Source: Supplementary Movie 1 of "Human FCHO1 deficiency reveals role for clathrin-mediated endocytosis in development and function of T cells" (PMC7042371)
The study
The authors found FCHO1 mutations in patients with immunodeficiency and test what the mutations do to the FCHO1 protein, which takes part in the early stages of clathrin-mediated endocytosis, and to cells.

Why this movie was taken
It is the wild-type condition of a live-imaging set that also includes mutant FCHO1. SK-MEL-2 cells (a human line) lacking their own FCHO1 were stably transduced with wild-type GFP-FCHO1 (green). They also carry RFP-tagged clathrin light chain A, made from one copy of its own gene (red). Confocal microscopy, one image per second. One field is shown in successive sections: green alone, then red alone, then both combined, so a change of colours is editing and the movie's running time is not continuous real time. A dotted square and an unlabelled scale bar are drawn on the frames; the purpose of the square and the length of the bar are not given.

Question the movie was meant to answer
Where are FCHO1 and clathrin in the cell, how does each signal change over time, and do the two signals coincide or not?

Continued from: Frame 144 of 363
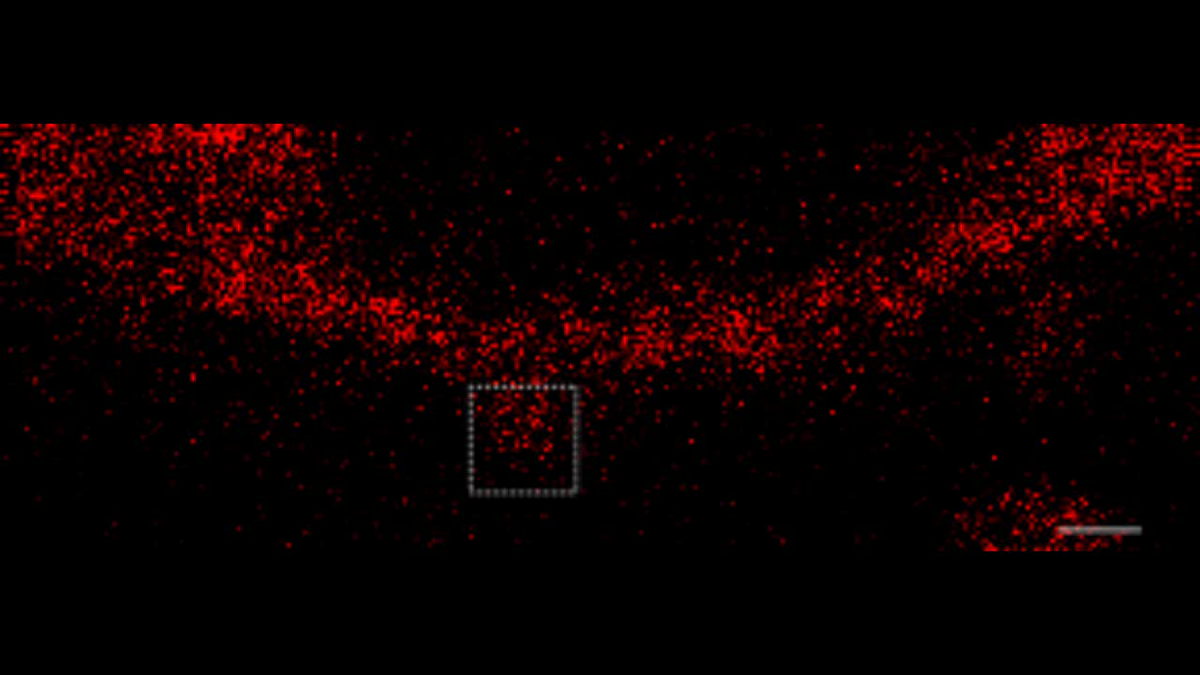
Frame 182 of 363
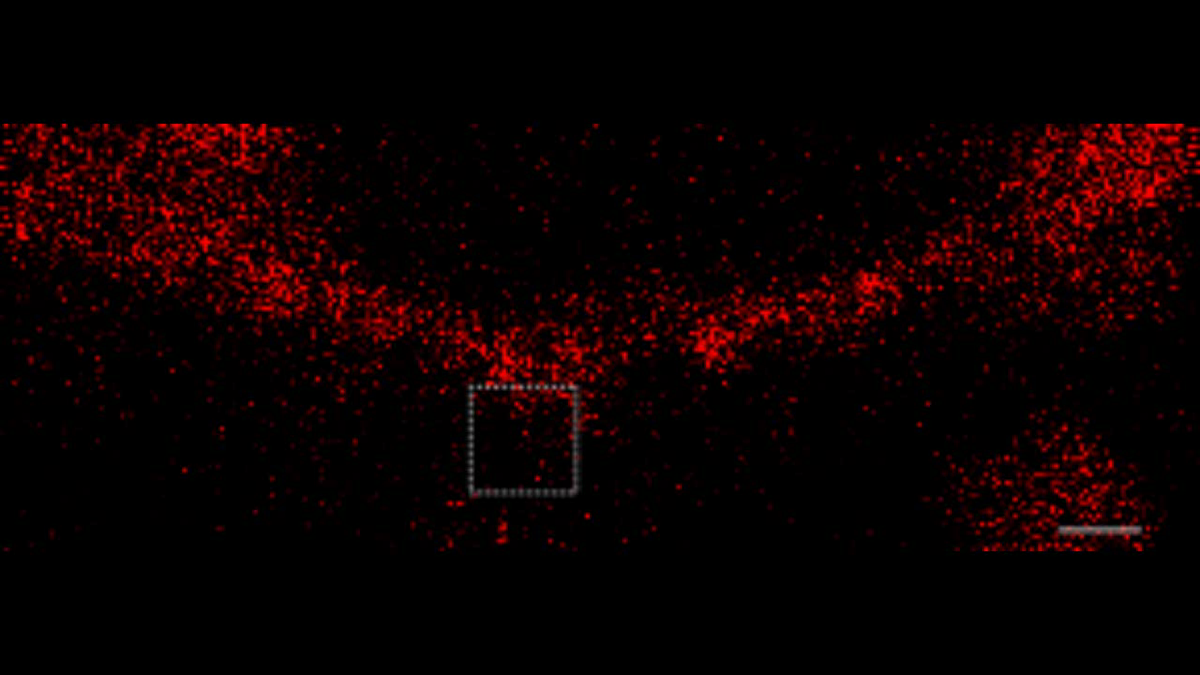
The cell retracts the bleb in the square, and clathrin leaves with it. Clathrin fills the bleb as a loose cloud for about the first half of the interval, then draws back toward its base and has nearly cleared by the end. The slow withdrawal matches the collapse in the GFP-FCHO1 section, so the two sections very likely show the same events.

Clathrin never forms a lasting compact spot in the bleb, which still favours freely moving triskelia. As the bleb empties, clathrin thickens where it joins the cell, supporting the idea that cytoplasm flowed out and back. Crowding there could mimic coats.

Farther along, clathrin enters an expanding neighbouring bleb, then gathers in a broad, grainy zone against the cell body, probably as both blebs retract. The outlying lobe also fills further. Many marginal patches shift and blend, but about three can be followed for roughly 35 seconds, two of them creeping along the edge: one by the thick cytoplasm, one between there and the square, and one between the square and the far margin. That duration suits coats or coat clusters, though slow endosomes close to the edge could last as long.

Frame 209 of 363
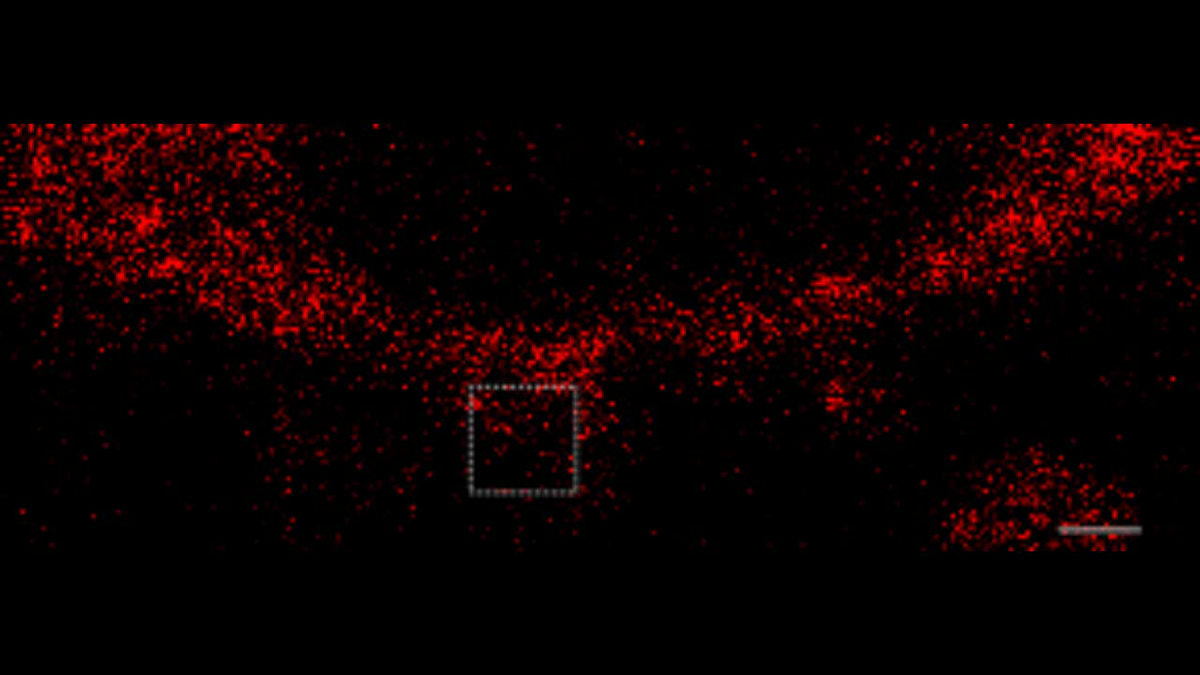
The cell draws in the broad bleb beneath the thick cytoplasm, and its clathrin retreats with it. At first a sparse cloud of clathrin reaches well beyond the dense cytoplasm. It recedes over the first half of the interval, and by the end clathrin forms a denser band with a clear outer boundary. Returning cytoplasm squeezed against the rebuilt edge probably accounts for much of this, although coats within the band cannot be excluded. No lasting discrete spots stand out there.

One marginal patch, between that zone and the square, recurs for roughly 18 seconds and then spreads out. That makes it a somewhat better coat candidate, but loss by uncoating, dispersal or focal drift would look alike.

Sparse clathrin re-enters the upper square late on, matching the low FCHO1 bulge at the equivalent time. Faint clathrin also appears outside the margin beside the square, while the outlying lobe shrinks. A compact patch beyond the margin becomes distinct only in the last two images, where the large round FCHO1 bleb inflates at the equivalent time. It therefore probably marks clathrin carried in with cytoplasm, but its persistence is untested.

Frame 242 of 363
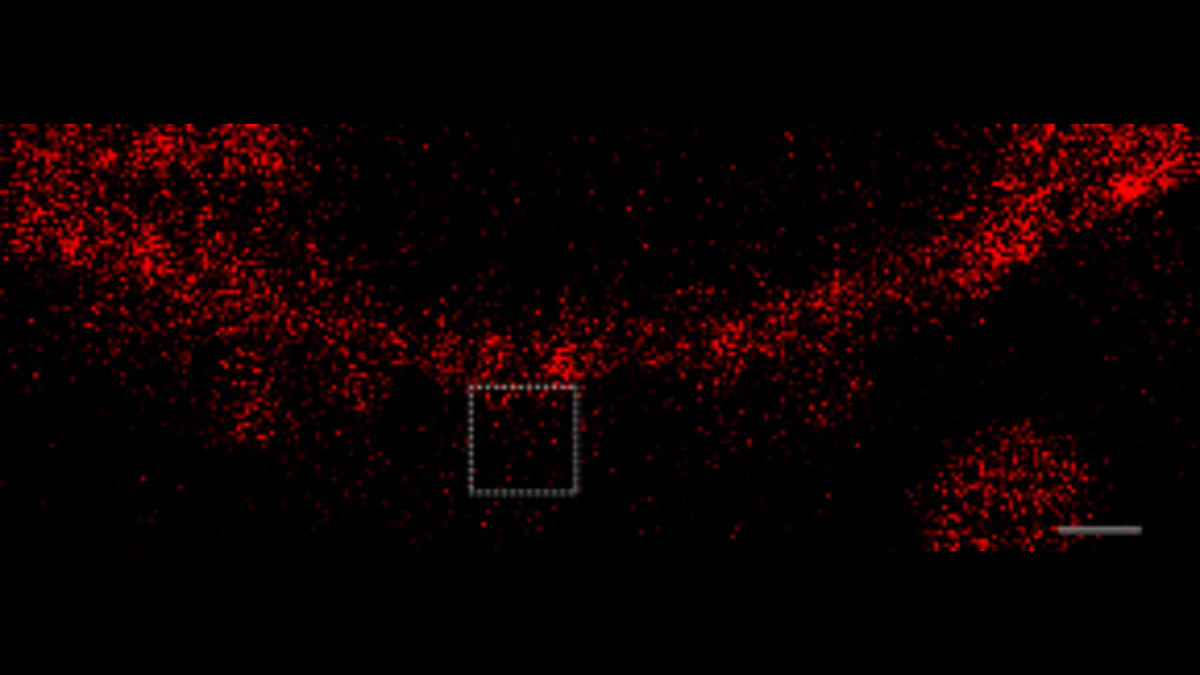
The cell draws in some blebs while the outlying lobe partly refills, and most clathrin again moves with the cytoplasm. Clathrin drains from the upper square and its flank as the low bulge subsides. Toward the thick cytoplasm, a faint, scattered cloud gathers into a denser lobe joined to the cell, as expected of a retracting bleb. The outlying lobe, after shrinking, regains about a fifth of its clathrin and becomes a rounder disc filled fairly evenly, so it shows no obvious coats.

The compact patch beyond the margin recurs for several images but loosens into a small lobe and fades, making it more likely bleb contents than one coat. Better candidates lie on the cell edge: a patch between the square and the far margin recurs throughout, and clathrin condenses late on the far margin, possibly where FCHO1 brightened. A dense patch in the thick cytoplasm also recurs, but its position back from the edge fits endosomal or Golgi clathrin as well as a pit.

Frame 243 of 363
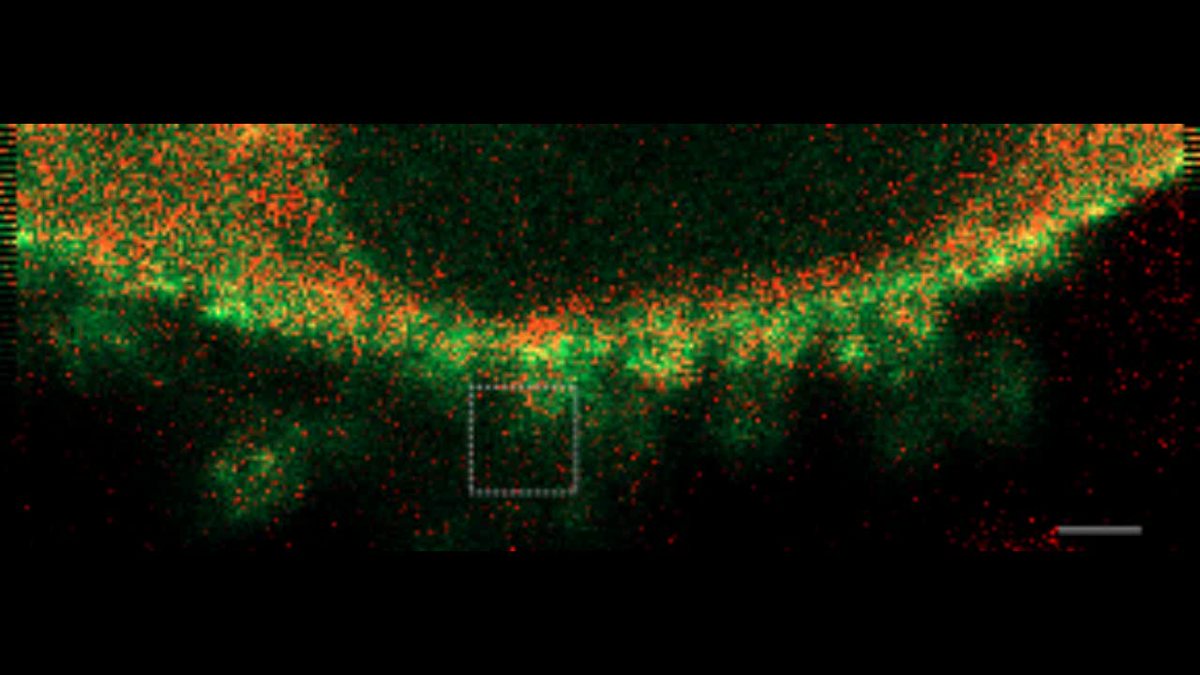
The movie now combines both signals, apparently restarting the recording, so the change is editing rather than a cellular response. The cell shows only partial coincidence: GFP-FCHO1 is enriched along the outer margin, while clathrin is densest slightly deeper, as expected if FCHO1 binds plasma membrane and clathrin also occupies cytoplasm, endosomes and Golgi.

The two overlap most at patches just above the square, beside it and along the far margin, making these the best coat candidates so far. Thick or folded cytoplasm could also produce overlap, and the grainy clathrin cannot resolve single pits. One bright FCHO1 stretch at the edge of the thick cytoplasm carries relatively little clathrin; it could be an early site before clathrin arrives, or simply membrane-bound FCHO1. Several blebs contain diffuse FCHO1 but little clathrin.

The clathrin lobe beneath the far margin shows almost no FCHO1, so it may belong to a neighbouring cell expressing little GFP-FCHO1, rather than being this cell's bleb as I had implied.

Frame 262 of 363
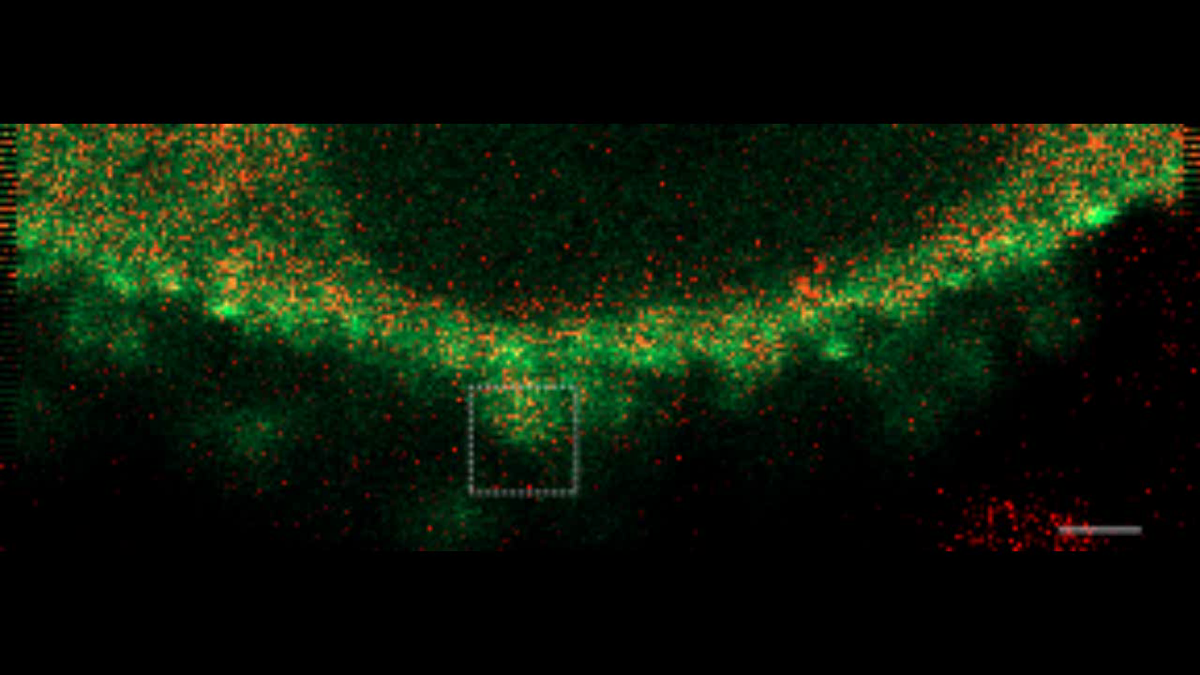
The cell pushes a new bleb into the square, and GFP-FCHO1 and clathrin enter together. The square is nearly empty of clathrin for most of the interval; then, within about three seconds, both proteins fill its upper half. Neither leads the other at this sampling, and they stay intermixed without a compact spot, which favours inflowing cytoplasm over coat assembly. Their overlap here is therefore weak evidence of a shared site.

The patches above and beside the square keep their overlap for most of the interval, with FCHO1 toward the outer face and clathrin deeper, then loosen as the bleb erupts. They remain candidates, but less secure ones.

One FCHO1 cluster beneath the margin persists throughout with little clathrin, and another stands out late on the far margin. These could be FCHO1-only membrane sites, but clathrin dims across the cell, probably by bleaching, so faint coats could be missed. The outlying clathrin lobe enlarges, still lacking FCHO1, which supports a neighbouring cell.

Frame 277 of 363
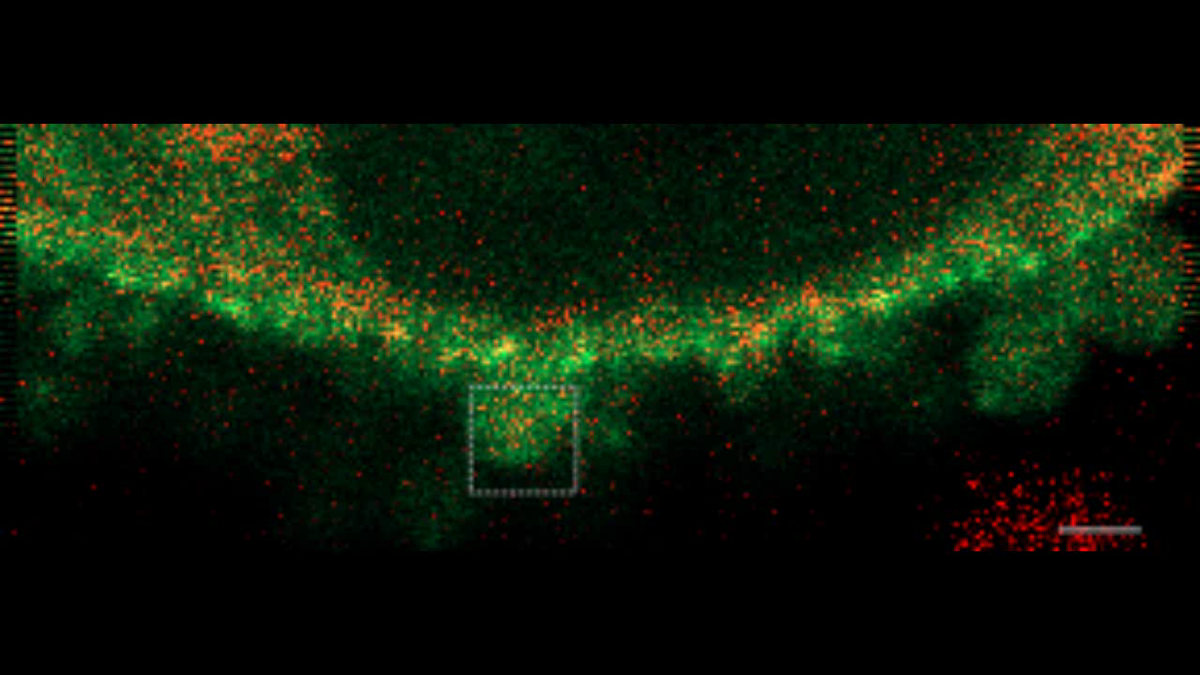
The cell inflates two blebs in succession beside the far margin, and both proteins enter each one without forming a shared lasting spot. The first swells within about three seconds and then holds its size; the second erupts near the first's base several seconds later and balloons just as fast. GFP-FCHO1 fills both as a diffuse haze with scattered, changing specks of clathrin, again suggesting inflowing cytoplasm. A small FCHO1 cluster appears briefly on the first bleb's outer edge with little clathrin.

The bright far-margin FCHO1 cluster persists for about ten seconds, then breaks up as the second bleb opens beside it. The bleb may have disrupted that membrane or shifted it out of focus, so its loss need not mean a coat finished. It picks up slight clathrin overlap before dispersing, weakening my suggestion that it was FCHO1-only, though the clathrin is near noise.

The bleb in the square lengthens slightly, then stalls with both proteins still intermixed. The outlying clathrin lobe keeps spreading without FCHO1.

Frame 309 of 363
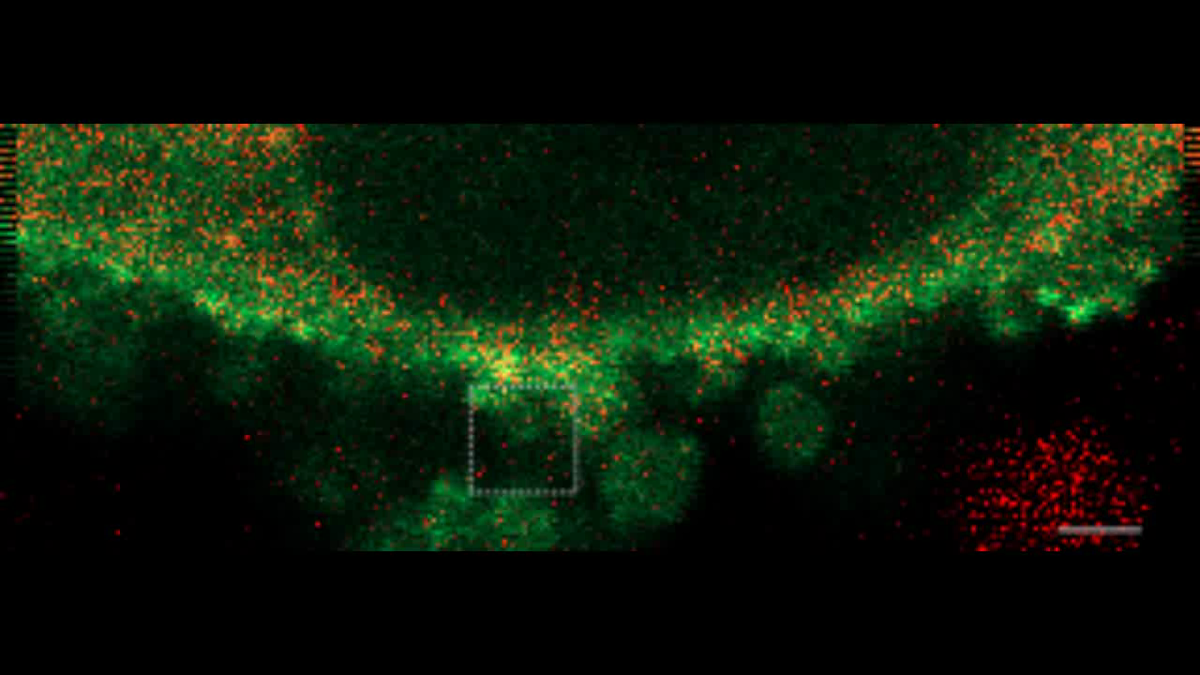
The cell retracts the bleb in the square and both far-margin blebs, and FCHO1 now separates from clathrin. In the square, the proteins stay mixed while the bleb begins to narrow. Clathrin then thins toward the base while GFP-FCHO1 lingers as a dense patch on the receding edge. Cytoplasmic clathrin probably flows back with the cytosol while some FCHO1 stays membrane-bound.

At the far margin, the smaller bleb shrinks first. As the larger follows, FCHO1 condenses into bright edge clusters with little clathrin, weakening the idea that bleb retraction builds clathrin coats there. Folded membrane or FCHO1 binding without coat assembly fits better, though bleached clathrin could be missed.

The best overlap lies at the base of the square's bleb, first on one side for several seconds, then late on the other. These could be coats or compressed cytoplasm. A low bulge on the square's flank carries both proteins, while new discs farther out hold diffuse FCHO1 and only scattered clathrin specks.

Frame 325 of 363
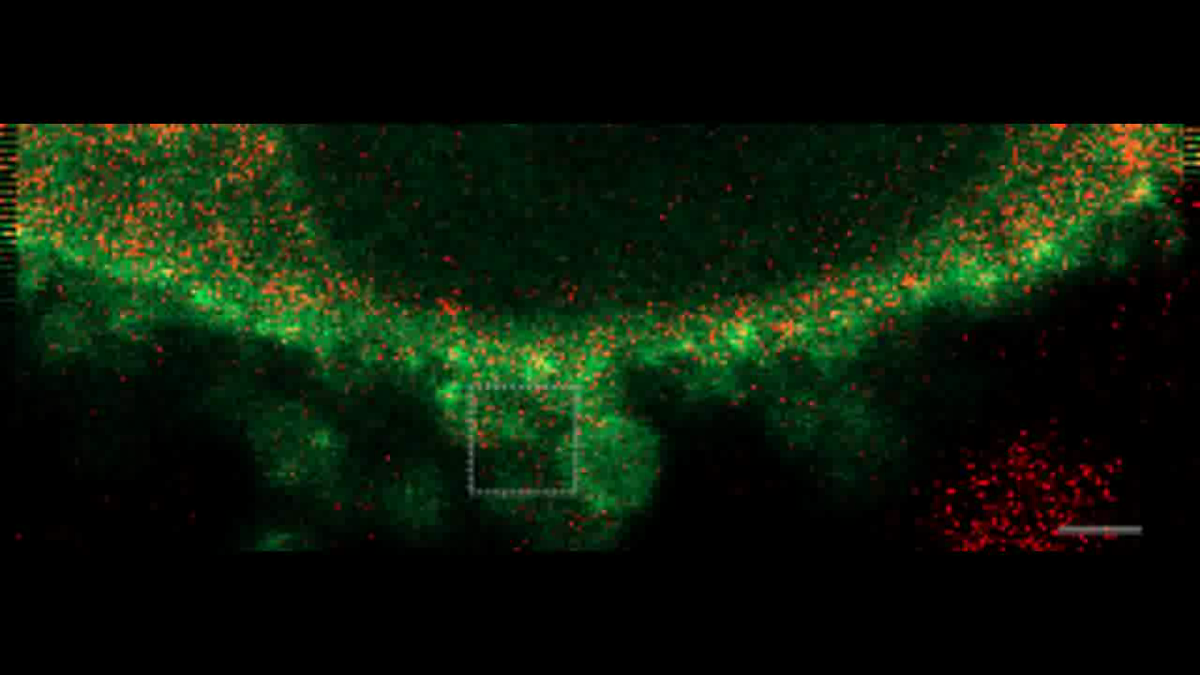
The cell finishes drawing in the far-margin bleb, and the FCHO1 clusters on its edge do not mature into lasting clathrin sites. The brightest cluster moves inward for about eight seconds, gaining at most slight clathrin overlap, then merges into a smoother margin. It may be dispersing as folded membrane flattens, though focal drift or bleached clathrin could hide a coat.

At the base of the square's former bleb, FCHO1 and clathrin overlap on both sides, then both patches loosen as a new low bulge spreads into the upper square carrying both proteins. That timing weakens them as coats and favours packed cytoplasm flowing outward. A compact FCHO1 spot remains on the bulge's flank with little clathrin.

The disc beside the square gains a broad neck to the cell, filled with diffuse FCHO1 and only scattered clathrin; another farther along fades. The outlying clathrin lobe recedes, then partly returns, still without FCHO1, consistent with a neighbouring cell that blebs too.

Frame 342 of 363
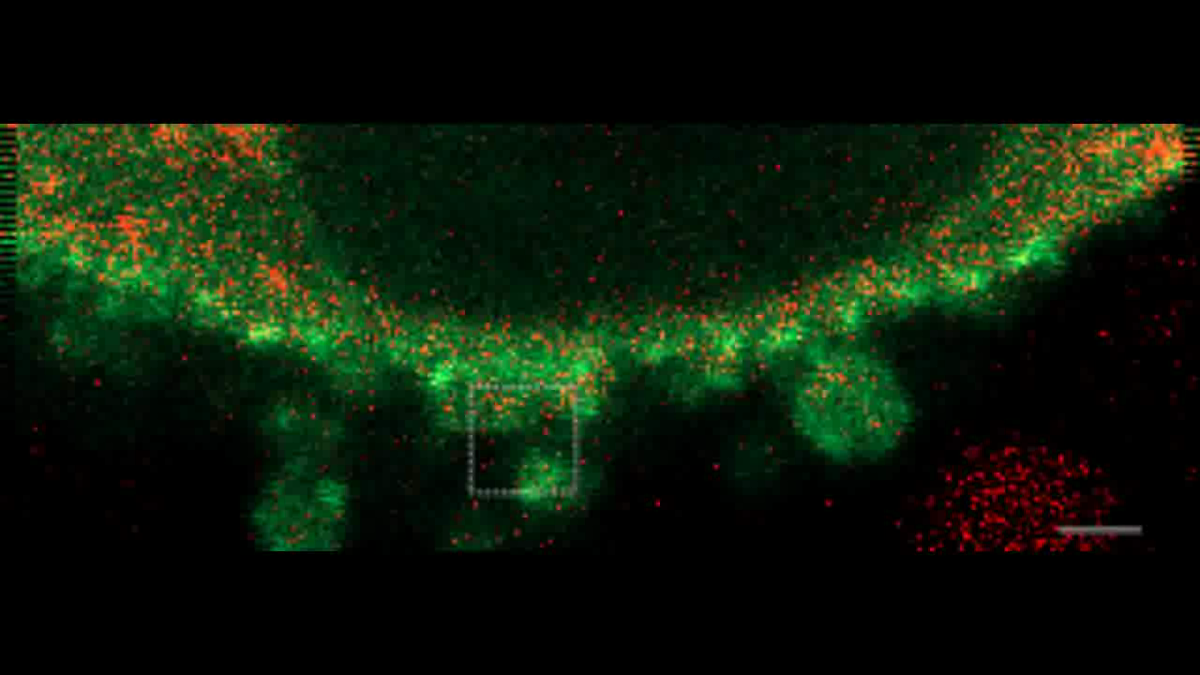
The cell withdraws the bleb beside the square while inflating a round one farther along, and neither builds a lasting site shared by FCHO1 and clathrin. The new bleb rounds up within about six seconds, then holds its size, filled evenly with GFP-FCHO1 but carrying only scattered clathrin, as expected of inflowing cytoplasm.

The retracting bleb narrows and shifts into the lower square. Its neck thins until a compact FCHO1 remnant seems cut off; the rest probably lies outside this plane, although pinching off is not excluded. Clathrin specks enter the remnant briefly but thin out as FCHO1 stays bright, so crowding or folded membrane explains it better than a coat.

The FCHO1 spot on the low bulge's flank persists throughout, with only intermittent clathrin overlap. It remains a plausible membrane site, but its duration alone does not show coat assembly. FCHO1 also brightens late on the far margin. Clathrin is plentiful there, but it is not clearly denser at the FCHO1 cluster than along the neighbouring margin, so my earlier guess that the two gather there stays open.

